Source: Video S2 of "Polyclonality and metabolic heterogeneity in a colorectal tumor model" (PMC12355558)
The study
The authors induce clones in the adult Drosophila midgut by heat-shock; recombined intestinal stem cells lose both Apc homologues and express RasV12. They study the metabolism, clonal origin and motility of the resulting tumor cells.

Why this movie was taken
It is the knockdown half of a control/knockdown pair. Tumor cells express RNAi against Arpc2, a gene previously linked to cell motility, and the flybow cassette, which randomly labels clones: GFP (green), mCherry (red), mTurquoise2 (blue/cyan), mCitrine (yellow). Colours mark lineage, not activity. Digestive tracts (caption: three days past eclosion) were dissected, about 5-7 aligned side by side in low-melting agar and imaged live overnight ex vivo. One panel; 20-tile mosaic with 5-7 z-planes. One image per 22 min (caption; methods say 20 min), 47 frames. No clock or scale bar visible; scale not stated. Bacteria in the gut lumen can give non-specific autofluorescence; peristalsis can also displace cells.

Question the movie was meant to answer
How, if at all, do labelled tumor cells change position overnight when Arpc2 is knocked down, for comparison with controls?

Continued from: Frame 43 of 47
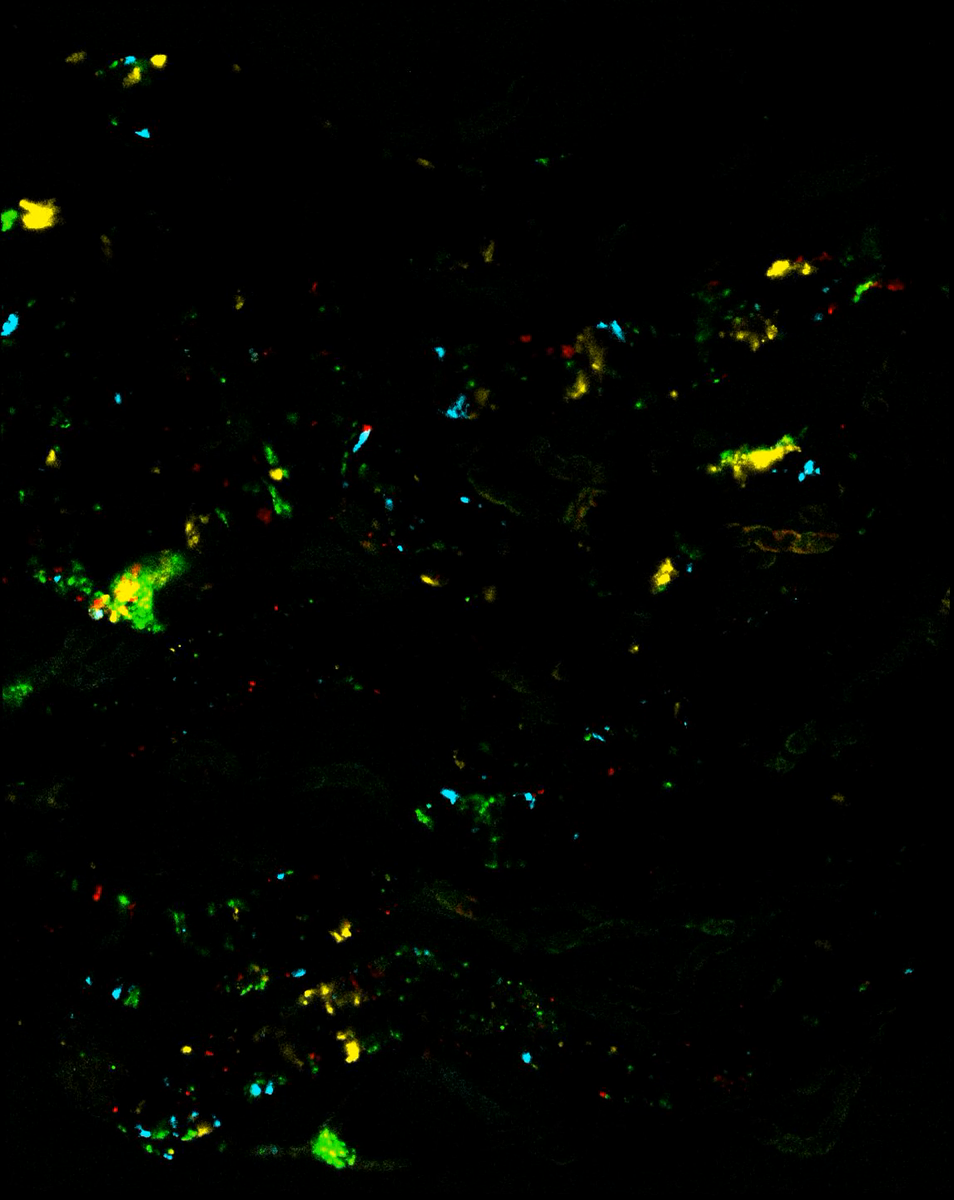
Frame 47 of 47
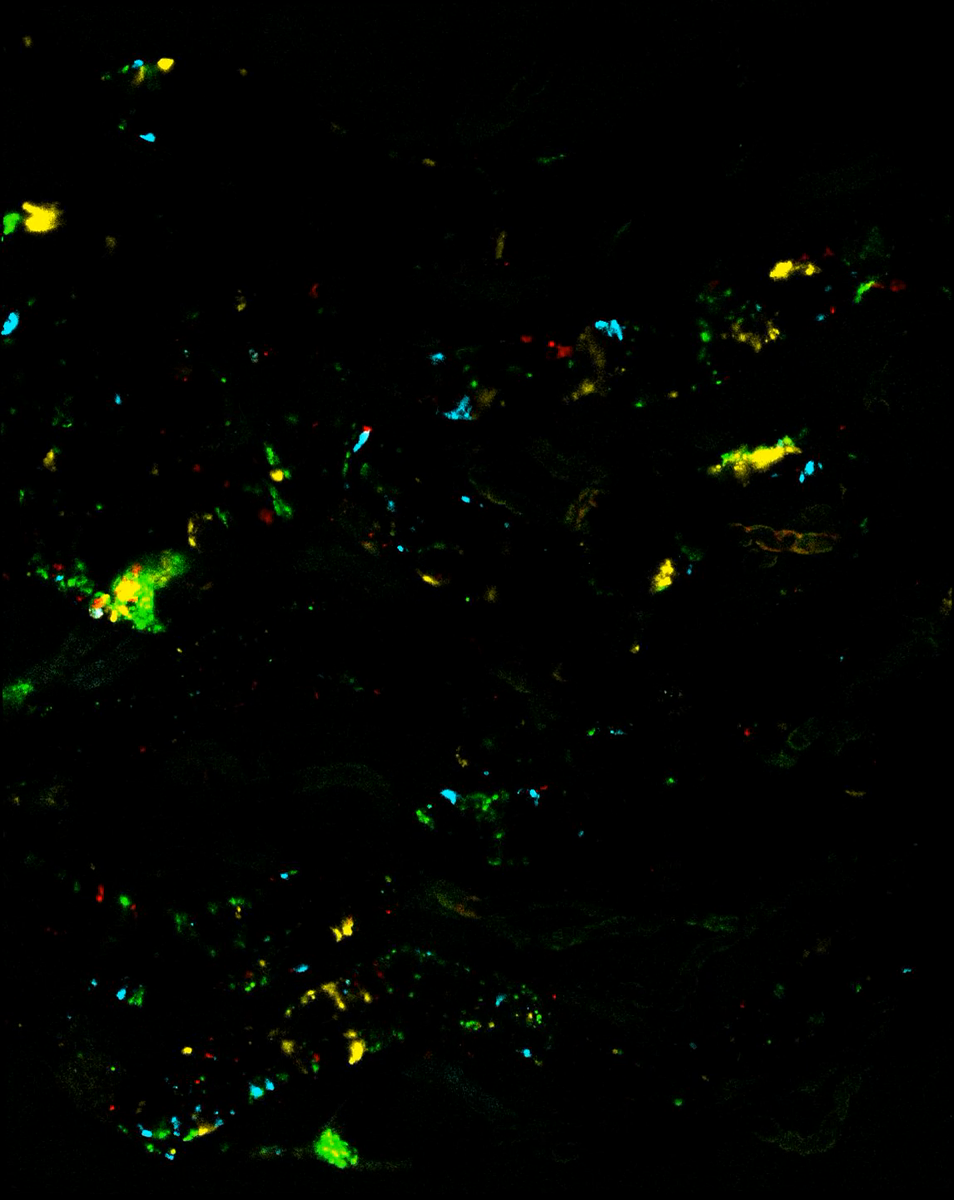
Most surviving tumor cells finish the record among the neighbours they have had for hours: over these last 88 minutes or so, the GFP–mCitrine mass, the central GFP patch and the two mCitrine bodies near the middle gut all hold their places.

The restless part is the right-hand side of the lower-left gut, where small mTurquoise2, GFP and mCitrine spots change pattern at every time point while the larger mCitrine cells beside them stay put. No spot can be followed reliably, so they may be shed cells or luminal material stirred by contraction, or fixed cells passing through focus, rather than crawling cells. The mTurquoise2 pieces beside the right-hand mCitrine mass remain apart, and those near the central patch dim. The mCitrine body at the upper-left group's edge elongates, then vanishes there within one interval as a smaller one appears well beyond it; a sudden jump, or a different object, fits loose material better than a crawling cell.

Across roughly 17 hours, I see local shape changes, a few cells that seem to break up, and two bodies that slip past a GFP neighbour, but no cell with a leading protrusion followed by sustained travel. That is compatible with impaired Arp2/3-dependent motility, though failing explant health could also contribute; only the matched control can show an Arpc2 effect.

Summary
Intestinal stem cells normally replace gut epithelium. Here Apc loss and RasV12 drive their clones to overgrow, while Arpc2 knockdown should weaken Arp2/3-dependent branched actin; in damaged fly guts, knocking down another subunit, Arp3, reduced stem cell protrusions and migration (PMC8660829). At the start, four lineages lie intermingled as single cells, elongated cells across the gut wall and a few compact masses. By about 2.2 h (frame 7), much of the luminal haze and many dim mCherry cells have faded, and by 3.7 h (frame 11) most elongated cells in the arched half of the lowest gut have given way to small spots. From about 4.4 h, one mCitrine cell near the middle gut becomes two bodies that keep separating. From 8 to 9.2 h (frames 23–26) an mTurquoise2 cell in the mid-right gut breaks into round bodies. At 9.2–9.9 h, all but the uppermost gut step together, back and forth, in a pattern that points to mosaic realignment. The upper-left group slides one way for about 6 h, then turns and passes its starting point by the end near 17 h, while the GFP–mCitrine mass stays anchored.

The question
This movie answers the question partly. With Arpc2 knocked down, most trackable tumor cells change shape and ride with their tissue (frames 1, 7, 26, 31, 47). Two bodies slip past a GFP neighbour (frames 17–47 and 37–43), but both dim or break up and neither shows a leading protrusion, so crawling is not established. In the paper's other movie, probably the control, most cells also stay put, but a pair of mCherry cells travels about five cell widths past stationary GFP neighbours. Of cells followed there for 20 intervals, about 4% moved more than two cell widths relative to neighbours, against none here, yet typical cells moved no less here. That hints that the knockdown removes rare travellers; it does not prove it, because long movers are few and more cells here disappear (about a third of the starting signal remains, against nearly three quarters). Short excursions between images, depth shifts and failing explant health could hide movement, and my identification of each file is itself probable.

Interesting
1. Compact masses outlast most elongated cells of the lower guts (frames 1, 11, 47), while some lone mTurquoise2 cells break into round pieces (frames 23–26 and 37–47). Clustering may protect cells, or dispersed cells may die, be shed or leave focus. Persistence is clear, its cause is not. Deeper z-stacks with a death reporter would separate these.

2. The two mCitrine bodies near the middle gut double their separation from frame 17 to 47, fastest at first, and the dimmer one passes a GFP cell that stays put. Daughters separating, creeping, or one wall layer sliding over another could explain it; uniform wall stretching alone does not fit the passing. A nuclear marker plus a muscle or wall landmark would test this.

3. An mCherry cell and an mTurquoise2 cell in the left-centre remain paired from frame 1 to 47. Adhesion between lineages could hold them together, although overlap in depth is possible; confidence is low to moderate. High-resolution stacks with E-cadherin staining would show contact, and comparing pair lifetimes with the control would test for an Arpc2 effect.

